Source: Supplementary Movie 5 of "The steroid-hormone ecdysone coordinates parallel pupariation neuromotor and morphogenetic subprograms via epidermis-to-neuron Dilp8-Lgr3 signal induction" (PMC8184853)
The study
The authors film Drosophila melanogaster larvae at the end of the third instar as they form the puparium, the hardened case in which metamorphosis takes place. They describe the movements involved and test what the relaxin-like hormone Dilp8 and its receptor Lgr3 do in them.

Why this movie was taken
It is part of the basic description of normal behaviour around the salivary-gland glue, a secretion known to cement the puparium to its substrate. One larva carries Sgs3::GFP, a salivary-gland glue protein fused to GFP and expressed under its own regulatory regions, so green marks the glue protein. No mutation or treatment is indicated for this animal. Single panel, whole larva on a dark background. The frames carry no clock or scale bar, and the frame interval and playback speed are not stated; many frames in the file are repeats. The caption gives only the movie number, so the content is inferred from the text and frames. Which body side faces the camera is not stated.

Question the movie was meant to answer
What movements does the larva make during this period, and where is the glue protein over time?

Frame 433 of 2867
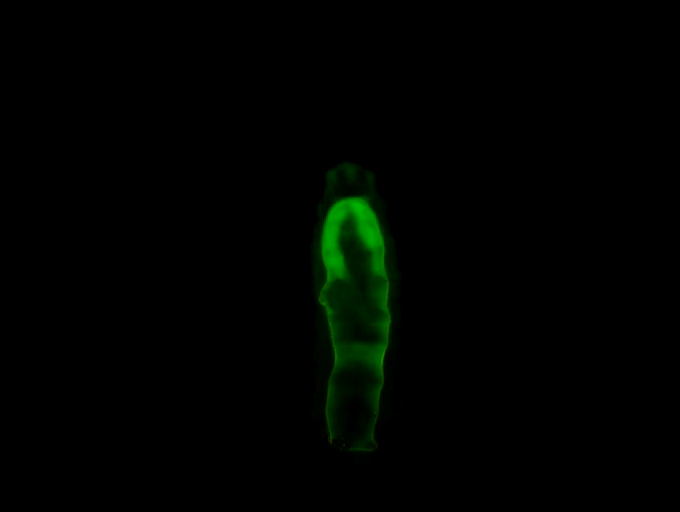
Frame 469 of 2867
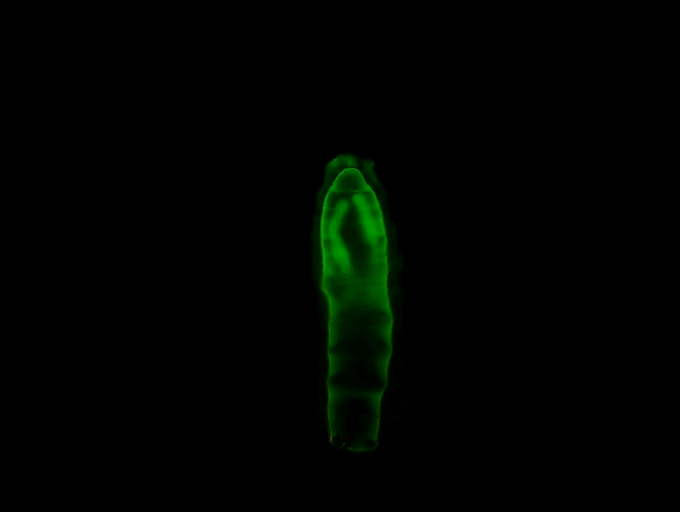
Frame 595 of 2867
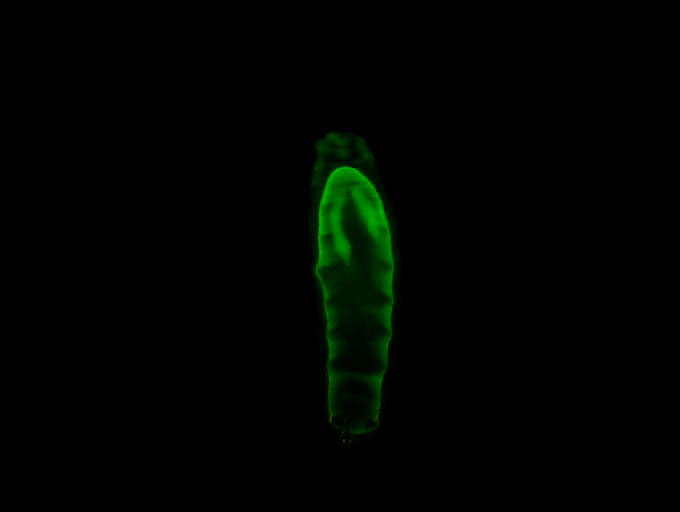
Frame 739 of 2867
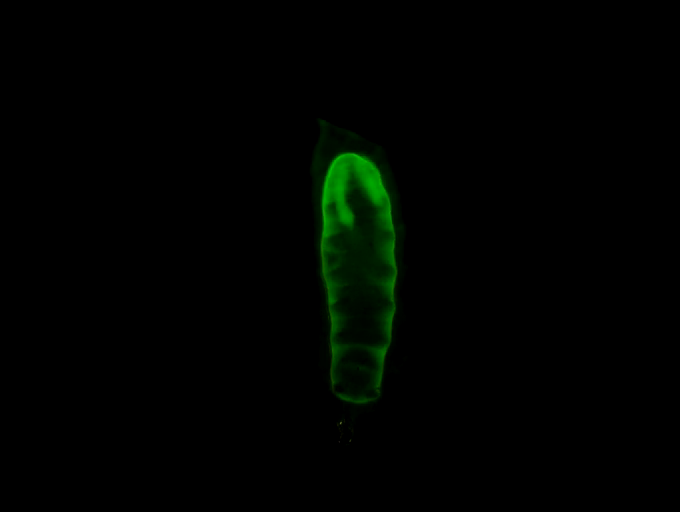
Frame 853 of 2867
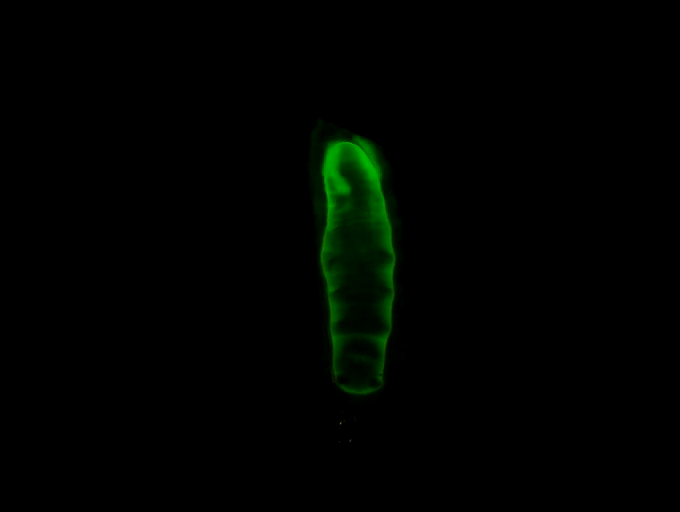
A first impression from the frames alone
The larva creeps headward while its waves travel tailward. Seen: the tail steps headward mainly as each wave reaches the rear (near 426, 491, 568, 646, 716, 815 and 940), adding up to about a quarter of body length, and specks first at the tail's edge end up well behind it. Established: head-to-tail waves drive backward crawling in ordinary larvae. Inference: the glue film changes the sign of displacement, with a better-held front and a slippery rear, so the same motor wave would act as a ratchet that pulls the rear onto the glue. This could seat and shorten the future puparium as well as spread glue.

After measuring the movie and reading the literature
Gluing larva creeps forward as waves run backward
While one fly larva spreads glue under its belly before forming its puparium, its rear is drawn forward in small steps, the earlier ones following squeezes that run from head to tail; the forward travel is already reported in the source paper, and no movie tests whether the glue causes it.

What could not be tested comes first: no movie shows a glue-free animal, and none shows ground contact or force. The reader's cause, a glue film that reverses the effect of a wave, is therefore undecided.

What is seen: in this one larva the tail creeps headward in nine steps. Specks left behind stay within half a pixel from frame 751, so the movement is not stage drift then. Between frames 421 and 961 the tail margin advances 71 px, about a quarter of the starting outline. About 34 px of this is matched by advance of the front and about 36 px by shortening.

The waves are less uniform than the reader said. A brightness wave runs from head to tail before 5 of 5 steps up to frame 664, but before only 1 of 4 later steps; width gives 6 of 9, and both measures agree on 4 of 9. Pooled lags are tailward in 12 of 14 brightness bands. A whole-body slope test came out zero or headward in 5 of 6 windows, probably because the lag is close to the wave period. So the pairing of tailward waves with headward movement holds for the earlier steps and is open for the later ones.

Two of four other measured animals, in Movies 6 and 8, also draw the tail forward. In Movie 8 muscle brightness passes tailward twice. Movie 6 is sampled too sparsely, and its lags lean slightly headward. Movie 7 is uncertain, and the Movie 3 animal hardly moves its tail while performing the behaviour. Forward travel is therefore common but variable.

Animals that cannot expel glue still performed the behaviour in 17 of 17 and 10 of 10 cases (Supplementary Fig. 7d). This weakens a need for glue, but their travel was not plotted. An alternative inference is that the motor pattern itself times constriction and anchoring so that segments slip forward after each wave, as in worms; headward waves may also contribute. Neither is shown.

The source paper states that the animal moves forward about half its length while waves progress from A2 to the rear, and Fig. 5b pictures the shift, apparently in this same animal. What I did not find there is the timing of each step against its wave, or the contrast with ordinary crawling, in which forward movement uses tail-to-head waves. A later paper calls the glue waves posterior-to-anterior, so their direction deserves a clean measurement. Overall: a real movement, mostly reported already, with an untested cause.

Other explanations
1. Glue film reverses the sign (reader's idea), about 20%. For: steps occur while glue spreads. Against, not decisive: animals that expel no glue performed GSB in 17 of 17 and 10 of 10 cases, controls 8 of 8, with unchanged aspect ratio (Supplementary Fig. 7d,e), but their travel is not plotted; Movie 3 shows GSB without tail advance, its glue not visible.
2. Headward waves do part of the moving, about 35%. For: the paper says waves run forwards and backwards; PMC11059401 calls them posterior-to-anterior; 3 of 4 late steps fit a headward brightness wave slightly better; Movie 6 lags were headward in 12 of 19 bands (brightness) and 12 of 16 (width), median about -0.3 file frames, below its sampling interval. Against: 5 of 5 early steps tailward.
3. Shortening onto a fixed head as sole cause, under 5%: front advances 34 px.
4. Stage drift or splice, under 2%: specks fixed after 751, no cut found in frames 301-1100.

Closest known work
Nearest: PMC8184853 (source, opened): same behaviour, waves and forward travel; left as new only the per-step timing and the sign mismatch in the earlier steps. PMC11059401 (opened by keyword): glue release with abdominal peristalsis, described as posterior-to-anterior, contrary to the earlier waves here; no net displacement in the passages read. PMC6572865 (opened by keyword): ordinary larvae crawl forward with posterior-to-anterior waves and backward with anterior-to-posterior ones; not pupariation. PMC3616270, PMC9199175, PMC4637366, PMC11187925: search abstracts only.

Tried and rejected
Dense-flow tracers collapsed together in the wave zone and were not used. Whole-body slope test: zero or headward in 5 of 6 main windows; Movie 3 early tailward, late zero. Movie 6 lags below the sampling interval, mostly slightly headward. Movie 3 pooled lags slightly tailward in 13 of 21 bands, 6 headward. Rear-line tracker too noisy. First tail threshold jumped, replaced. In Movie 8 the head margin is clipped by my label mask from frame 169, so only its tail rows are used from there; its head advance is seen by eye.

